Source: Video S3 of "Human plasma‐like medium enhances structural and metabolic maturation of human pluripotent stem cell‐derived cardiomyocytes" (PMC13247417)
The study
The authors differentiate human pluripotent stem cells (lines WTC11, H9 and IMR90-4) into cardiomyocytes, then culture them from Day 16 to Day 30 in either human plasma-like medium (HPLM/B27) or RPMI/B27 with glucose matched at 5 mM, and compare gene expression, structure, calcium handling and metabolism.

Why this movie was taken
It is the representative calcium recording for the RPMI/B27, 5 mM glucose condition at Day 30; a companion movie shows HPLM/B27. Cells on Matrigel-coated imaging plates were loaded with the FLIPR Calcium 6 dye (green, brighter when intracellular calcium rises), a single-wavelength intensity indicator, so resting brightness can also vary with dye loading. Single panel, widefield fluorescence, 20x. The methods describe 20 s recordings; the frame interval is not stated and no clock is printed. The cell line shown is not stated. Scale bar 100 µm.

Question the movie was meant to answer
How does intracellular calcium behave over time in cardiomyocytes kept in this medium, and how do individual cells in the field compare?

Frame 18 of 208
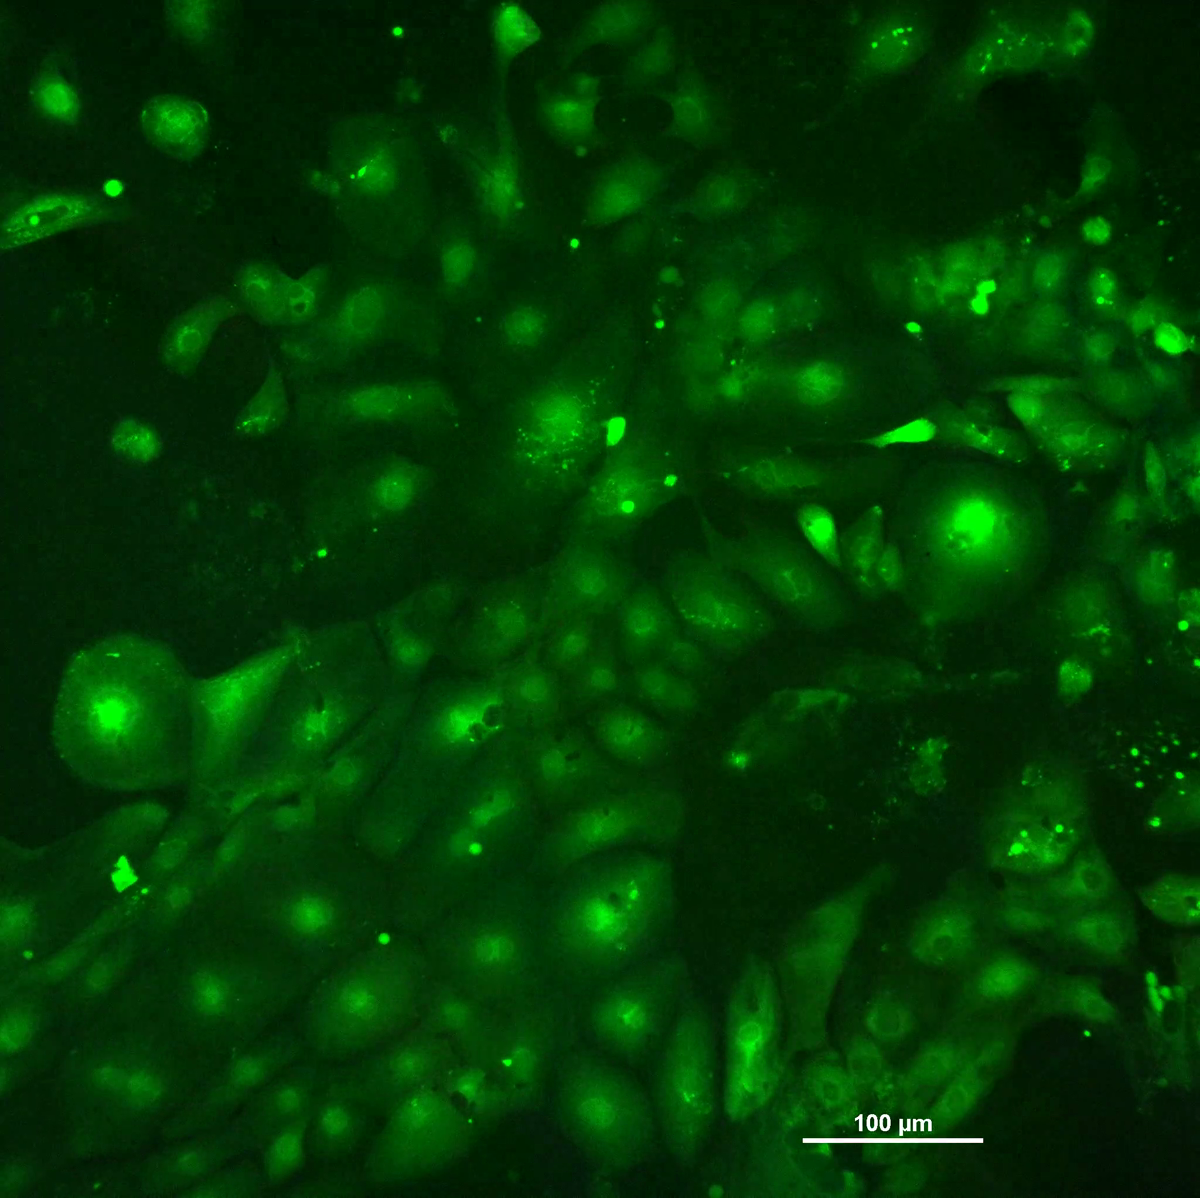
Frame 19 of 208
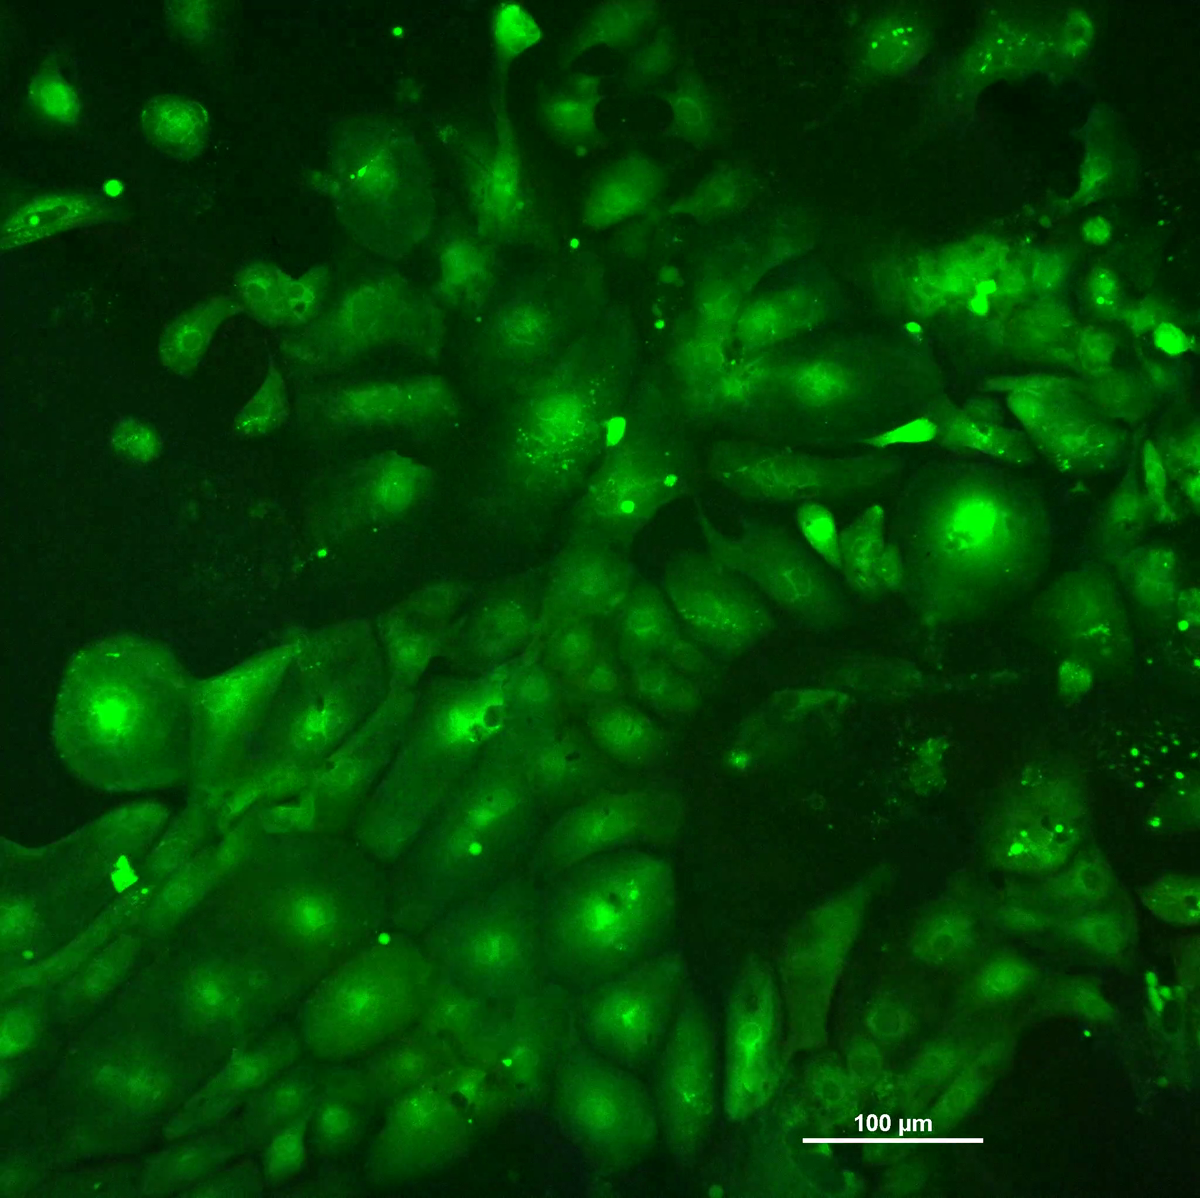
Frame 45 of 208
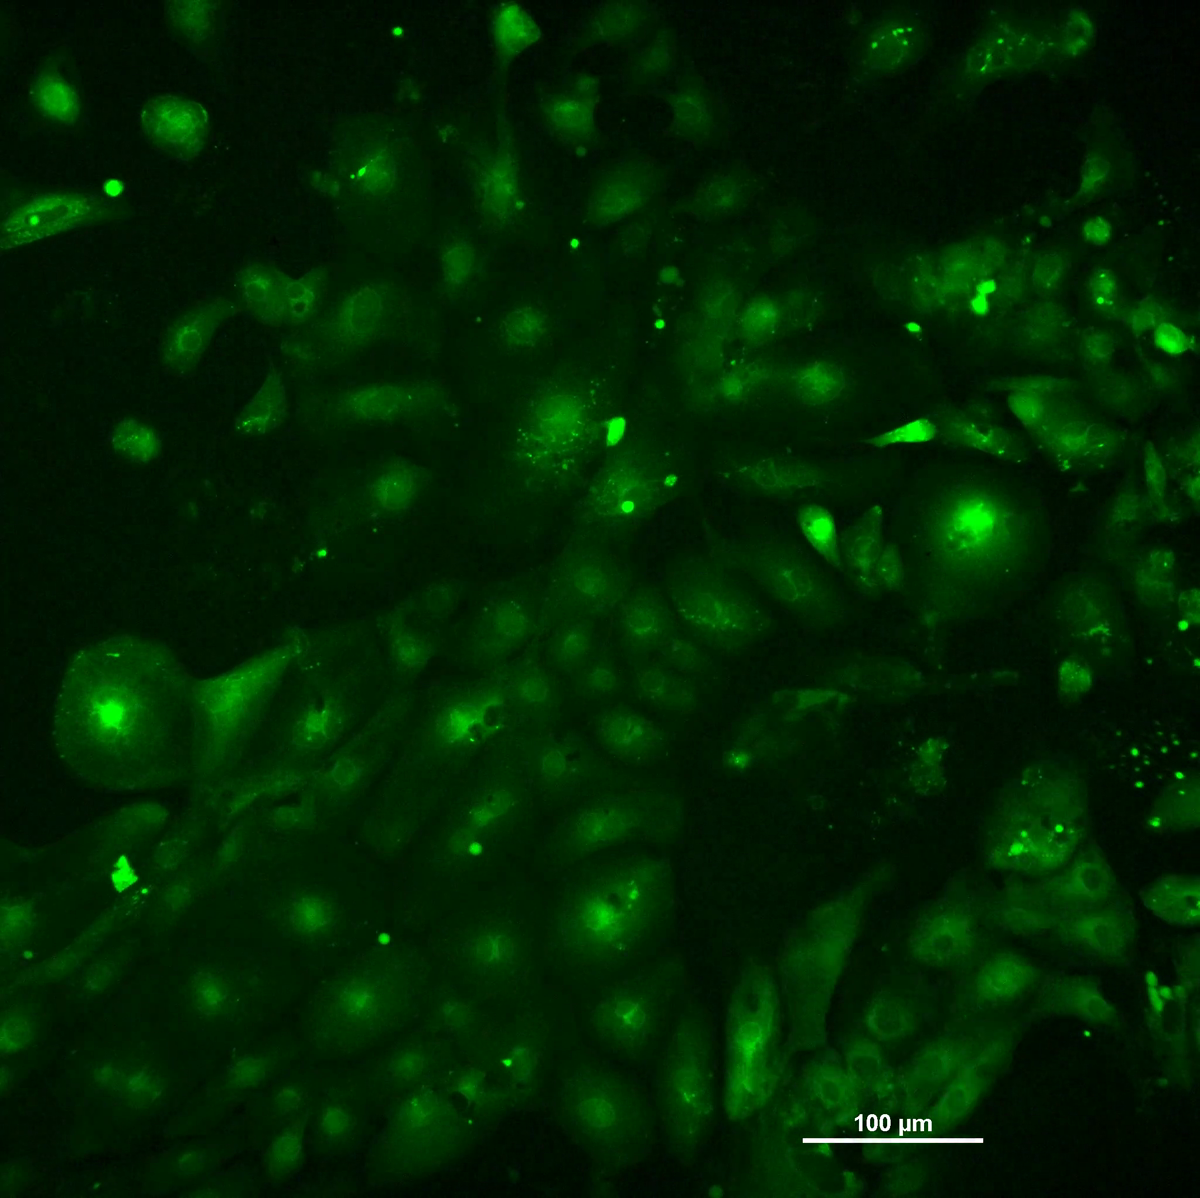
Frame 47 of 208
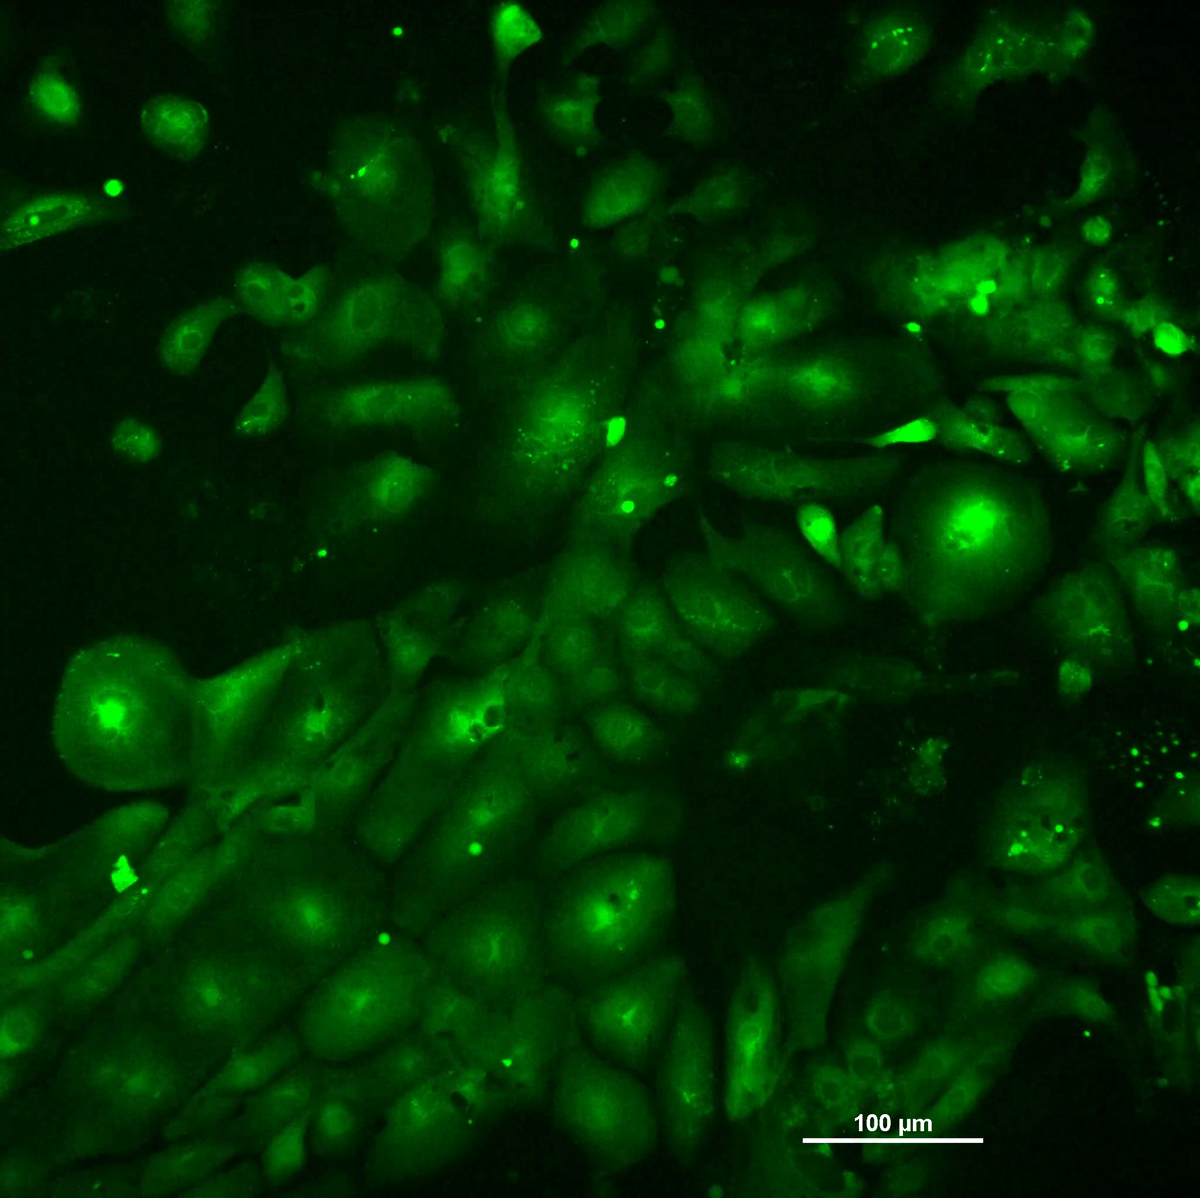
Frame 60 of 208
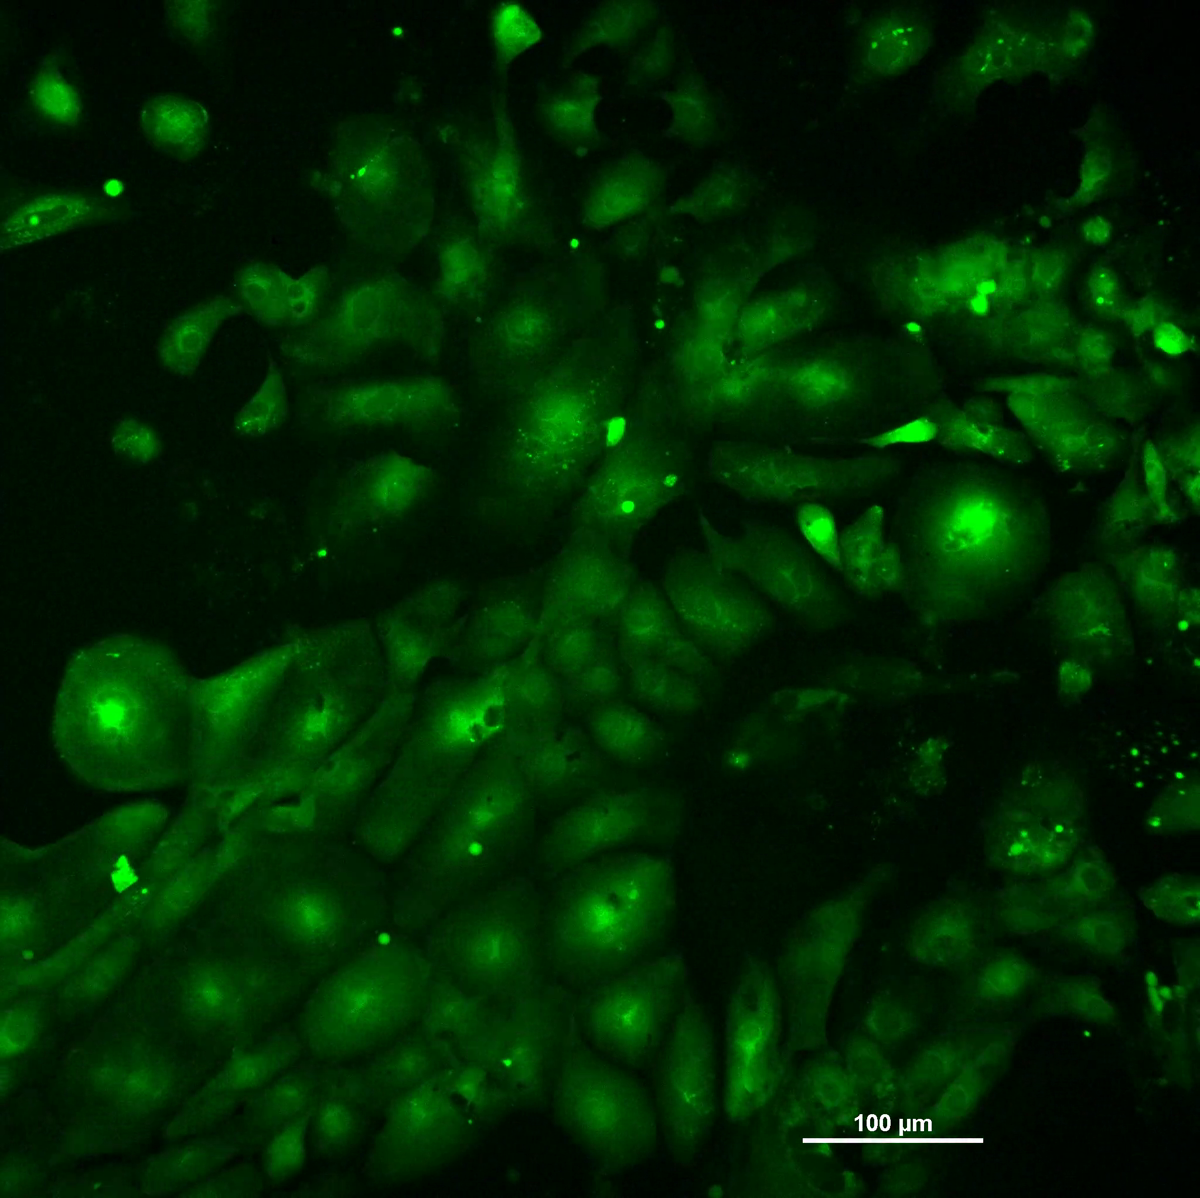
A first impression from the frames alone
A regular 26- to 27-frame series led by the lower cluster survives extra beats that also invade the cluster. Frames: the lower cluster rises before the sheet near frames 18, 45, 71, 98, 125, 152 and 178, and its outermost cells lead in several of these. The cluster also takes part in beats at 60, 113, 141 and 169 without shifting the next lead, even when the extra beat is late. Established knowledge: a pacemaker invaded by a propagated beat is normally reset, and an unreset series is the hallmark of parasystole or a source behind entrance block. Inference: this culture may contain a protected pacemaker at or beyond the outer edge of the cluster. The last beat at 205 loses the usual lead and comes 25 frames after 180, so protection may be incomplete (modulated).

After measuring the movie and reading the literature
Nearly regular cell-cluster-led beats in irregular heart cells
In one recording of irregularly beating human stem-cell heart muscle, eight beats, seven of them starting in one small cell cluster, were almost evenly spaced even though five other beats also swept through that cluster, but fourteen beats are too few to tell a protected pacemaker from ordinary explanations.

What decides the question, pacing at scanned phases and wide-field voltage mapping, cannot be done on this movie. The result is therefore a timing pattern in one field of 14 beats, without a mechanism.

The pattern is partly as described. Cells in the lower-right cluster rise before the main sheet in 8 of 14 beats, by 0.4-2.0 frames. Seven of these, with the final beat at 204.5, form a series 26.7 frames apart with an SD of 0.36, close to the sampling limit. Five extra beats sweep through the cluster in between, and in 5 of 5 the next member of the series arrives as if nothing had happened. Two claims fail: the beat at 140 is also cluster-led, so lead does not define the series, and the final beat is on schedule, so weakening protection is not shown.

How strong is the absence of reset? If every extra beat reset the cluster, so small a spread would arise in 0.8% of simulations, but in 14.7% without the single late beat at 169. Searching reset trains for any equally complete series finds one in 3-13%, depending on tolerance; planted series are found in 87-99.7%. The evidence is suggestive, post hoc and leans on one beat.

Parasystole would explain it, but so would others. A single source of half the period (13.36 frames), with alternate impulses late or blocked, needs only one clock: 8 of 8 even slots are on time, 6 odd beats are all late and 2 odd slots are empty. I tested that fit, and it is not special: random extra beats outside refractoriness lie as close to mid-cycle in 34-82% of simulations. At least 4 of 6 odd beats also lack a cluster origin, and the one at 192 begins in the left sheet. I keep the single source as a weak favourite (0.33) on economy alone.

For parasystole: human stem-cell phase-response curves have their discontinuity at 0.38-0.71 (PMC12900431), so beats at 0.55-0.65 should often shift an unprotected pacemaker. Against: a neutral response is possible, phases are narrowly sampled, and the visible cluster is itself invaded. Protection, if any, lies in unseen cells.

The three other movies are regular; with no extra beats, they cannot test reset and say nothing firm about medium. The paper's calcium and beat-rate passages, Figs 3 and 4, graphical abstract and supplement text show no rhythm or activation analysis. Seen: a near-regular, mostly cluster-led series. Untested: its source, protection and cause. At best it is a new instance of a known rhythm disorder.

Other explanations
1) Protected (parasystolic) pacemaker, period 26.7, with a separate source of extra beats (0.22). For: five of five invading beats at phase 0.55-0.65 shift the next beat by <3%; 192 starts elsewhere; published hiPSC-CM phase-response discontinuities lie at 0.38-0.71, so an unprotected pacemaker would often be shifted here. Against: the cluster itself is fully invaded in 5 of 5, so protected cells must be unseen; the second source is silent in 2 of 7 cycles, unexplained; phases cover only 0.55-0.65; reset is not firmly excluded.
2) Unprotected pacemaker with a neutral response at this phase, or two oscillators coupled near antiphase (0.22). For: early-phase stimuli have negligible or prolonging effects when the discontinuity is late. Against: near-zero shift needed in 5 of 5, including phase 0.65.
3) Ordinary irregular competing foci with normal reset, the regular subset partly selected (0.20). For: reset trains match in 3-13% of scans and 15% without the 169 beat; the field has other independent cells (a right-edge cell every ~7-9 frames, an upper-left cell every ~20). Against: all-beat reset test 0.8%.
4) Imaging artefact (0.03). Against: same cells lead while the sheet stays dark; S4 handled the same way is regular.

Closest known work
Nearest opened: PMC12900431, phase-response curves of hiPSC-CM spheroids under optogenetic pacing, used to model modulated parasystole in patients. Same: human stem-cell heart muscle treated as a resettable pacemaker. Differs: imposed stimuli, voltage, spheroids. Left as new: only a spontaneous, near-regular, cluster-led series with extra beats in one monolayer field; mechanism unproven.
PMC4452796 (opened passages): neonatal rat monolayers with interbeat variability and multiple activation sites; no unreset series in the passages read.
PMC6610482 (not opened; abstract): conduction impairment in patterned hiPSC cultures at high trigger frequency, relevant to exit block.
PMC12666964 (not opened; abstract): clinical parasystole criteria.
PMC10692837 (not opened; abstract): late-cycle bigeminy with fusion can mimic parasystole or 2:1 block.

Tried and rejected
Single 13.36-frame lattice as strong evidence for exit block: rejected, the odd-beat fit is no better than random placement after refractoriness. My first nulls (0/300, 0/300) were too strict and lacked a positive control; replaced by a check. Pre-beat calcium ramp in the outer cell: background/compression noise. Fast right-edge cell as driver: not locked to the series. Lost protection at 205: mixed reference times. Ordering of simultaneous beats by within-frame rise: no clear origin except 192 and partly 141. S4 frame-26 event: illumination-like step. Repeated frames: none.

